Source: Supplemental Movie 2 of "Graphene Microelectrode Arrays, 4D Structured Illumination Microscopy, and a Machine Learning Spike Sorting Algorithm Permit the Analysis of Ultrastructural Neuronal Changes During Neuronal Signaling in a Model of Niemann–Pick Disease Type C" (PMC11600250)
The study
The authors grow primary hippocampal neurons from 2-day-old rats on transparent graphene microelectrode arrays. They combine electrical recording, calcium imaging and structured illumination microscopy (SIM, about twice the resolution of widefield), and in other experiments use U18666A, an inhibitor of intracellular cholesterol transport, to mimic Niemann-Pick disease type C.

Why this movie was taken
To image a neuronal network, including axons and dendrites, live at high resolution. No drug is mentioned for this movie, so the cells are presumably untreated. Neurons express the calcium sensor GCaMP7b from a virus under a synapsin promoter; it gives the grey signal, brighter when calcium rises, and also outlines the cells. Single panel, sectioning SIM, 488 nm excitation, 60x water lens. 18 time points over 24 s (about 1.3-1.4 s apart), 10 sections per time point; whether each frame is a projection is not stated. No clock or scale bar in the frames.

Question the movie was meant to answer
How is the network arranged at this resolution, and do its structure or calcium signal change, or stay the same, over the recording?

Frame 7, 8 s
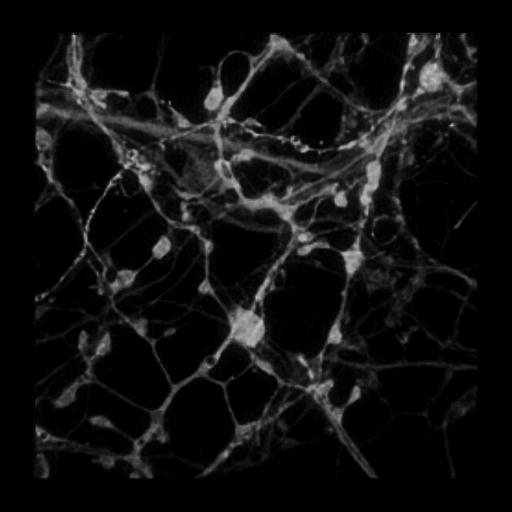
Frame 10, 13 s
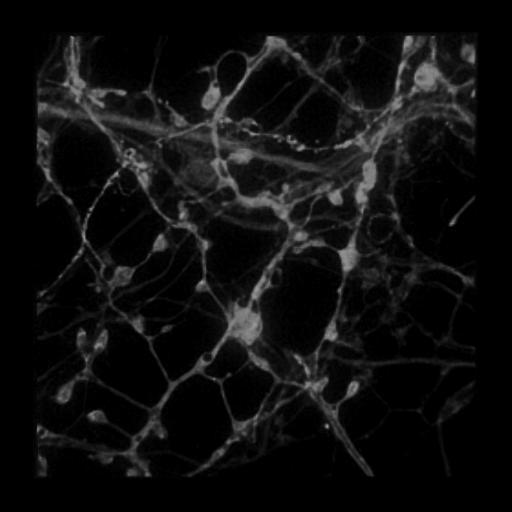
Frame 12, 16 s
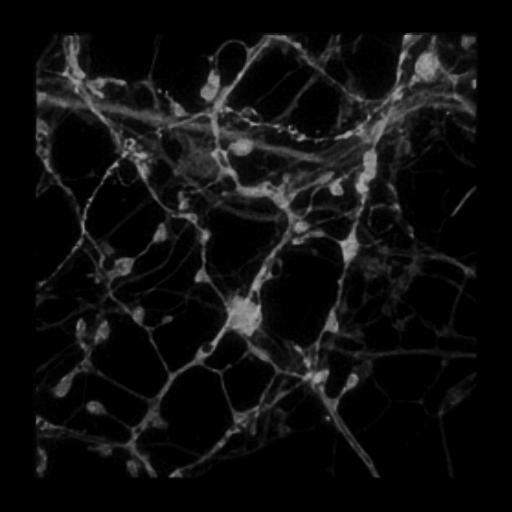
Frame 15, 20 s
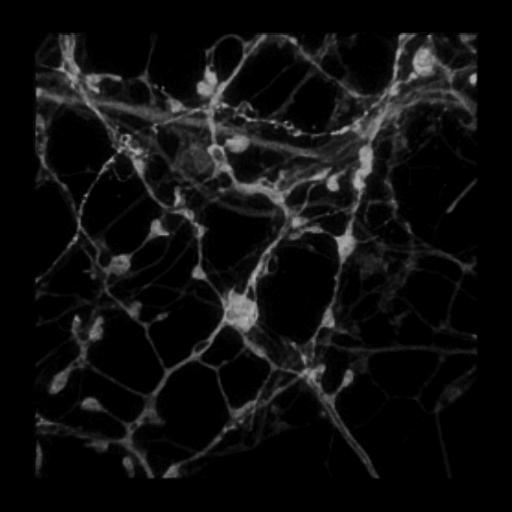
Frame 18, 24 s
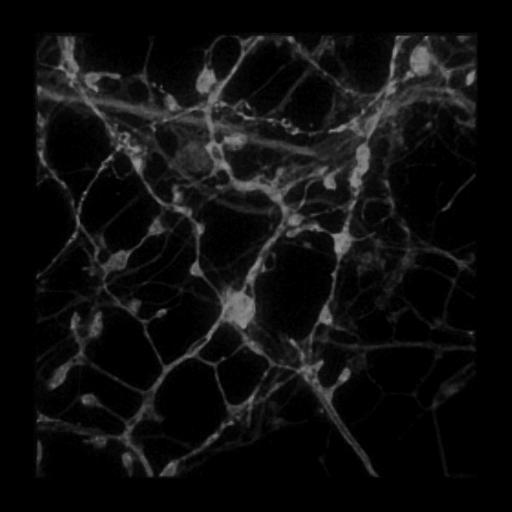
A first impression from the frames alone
A thin arched neurite vanishes in one sampling step while its club-like stem becomes a lasting rounded bulb. Seen: the arch spans the space through 8 s and is gone at 10 s. In the same step the club-like base becomes a larger, smooth bulb, and neither change reverses by 24 s although other bulbs change shape and change back. Established: neurites in culture carry tension, and a cut or detached neurite can recoil quickly and gather into a bulb. Inference: one end detached and the process snapped back, giving a rare untriggered view of neurite recoil with nothing in the background to explain it. Against this, the bulb gains more signal than the visible arch loses, so part of it may have rotated into the section. The network drift also turns around at about this time, so a mechanical disturbance could have released the arch or tilted it away.

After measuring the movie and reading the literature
Overlying neurite vanishes as its swelling balloons
Once, in one recording of untreated cultured neurons, a fine process lying across the network disappeared from view on both sides of a small swelling within about one to three 1.3-second samples, while that swelling became a larger, rounder bulb that lasted to the end.

This rests on one event in one movie, and the tests that would settle its cause, the raw sections after frame 7 and a membrane marker, are not available.

The first reader saw a thin arch vanish and its base become a bulb. That is in the pixels. With drift removed, the base grows from 379 to 482 pixels between frames 7 and 8, becomes rounder and stays large to frame 18. The arch falls to background over frames 7 to 9 and does not return, but it had begun to dim before.

More is lost than was reported. A V-shaped process left of the ring-bearing dendrite goes at the same step, from 2.37 to 0.96 to 0.47. A locally registered search for lasting change gives this step the most lost pixels of 13, with the bulb as its largest gain. That ranking is not robust to method: counts of dimmed ridge pixels are similar in the next two splits, and rigid registration gives nearly equal losses at two other splits. Another bulb elsewhere also lost a large patch. The pairing of loss on both arms with gain between them is what stands out.

The source figure explains the layout. Fig 4e prints the far section at 0 and 1 s, where V, 'club' and arch look like one process passing over the dendrite, with the club as a swelling on it. The stem-and-free-arch reading is probably wrong. It also answers the worry that the bulb gained more (306 units) than the arch lost (158): the V lost 547. With a calcium sensor and possible maximum projections, this is consistency, not a balance of mass.

The process lies in the outermost printed section, so it may simply have left the volume. A rigid focus shift is unlikely because the swelling on the same process grew and 11 of 13 landmarks changed by 12% or less, although some in that section dimmed 7-12%. A local lift that turned the swelling broadside, or drainage of label from arms still in place, remains open. After laser cuts, label leaves axons at once but bulbs take 1 to 3 hours.

Tension and snap-back of released axons are known. The passages of the paper read do not describe this event. It did not recur in S3 or, in a weak test, S4; S1 was only viewed. The event is real as a change in the images. Collapse of an overlying neurite onto its own swelling is the best reading, at about 50%, and would be a new case of a known kind.

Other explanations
1. Local lift or tilt of this process out of the imaged volume, about 28%. For: outermost printed section; the culture moves; nearby bulbs change shape; slight dimming of some structures seen in that section; the arch dims before the step. Against: the node on the same process grows rather than leaves. A lift that turns the node broadside would still fit.
2. Drainage of the label from thin arms still in place (pearling or injury-type withdrawal), about 15%. For: no sideways movement of V before loss (peak y 194-195 to f8); after laser cuts GFP leaves axons at once. Against: nothing decisive; no membrane marker.
3. Rigid focus shift of the stage, about 5%. For: ridge median falls 5-6% per split at f7-9. Against: strong loss is concentrated on this path; removing the outermost process should not enlarge its node; the large bright body is 7.08, 6.78, 7.09 at f6, f7, f8.
4. Calcium or display change, about 2%. Against: the global flash is at f4; outline and area change, not only brightness.

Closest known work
Nearest opened: PMC5779230 (passages), laser-cut cultured cortical axons: GFP disappears from the axon at once, and a bulb usually forms over 1-3 h. Same: label lost along a process, bulb afterwards. Differs: deliberate cut, end bulb, hours. Left as new: no deliberate trigger, a pre-existing swelling part-way along, seconds; one event, mechanism untested.
PMC5478281 (passages): cultured axons carry tension (mean 679 pN), zipper spontaneously, and snap back when released. Differs: no collapse into a bulb in the passages read.
PMC10999686 (passages): slow contraction of axon tracts, and citations that severed axons retract.
PMC4179426 (abstract only): drug-triggered rapid neurite retraction.
PMC11600250 (source, opened): reversible local enlargement, Fig 4c.
Nine searches of titles and abstracts; not exhaustive.

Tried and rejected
Field-wide lateral jump at f7->f8: not seen. Drift reversal as trigger: it follows two steps later. f4 calcium flash: effect persists in normalised data. Arch-only signal balance: fails; including V, loss exceeds gain. Sideways motion of V before loss: none. Counting dimmed ridge pixels as a marker of the step: does not single it out. Rightward continuation of the loss: mixed, not relied on. Same detector on S3 and S4: no paired loss and gain counted; S4 has one large-loss split (1,283 px) beside the removed washed-out frame, set aside. First local-registration script failed and was rewritten.

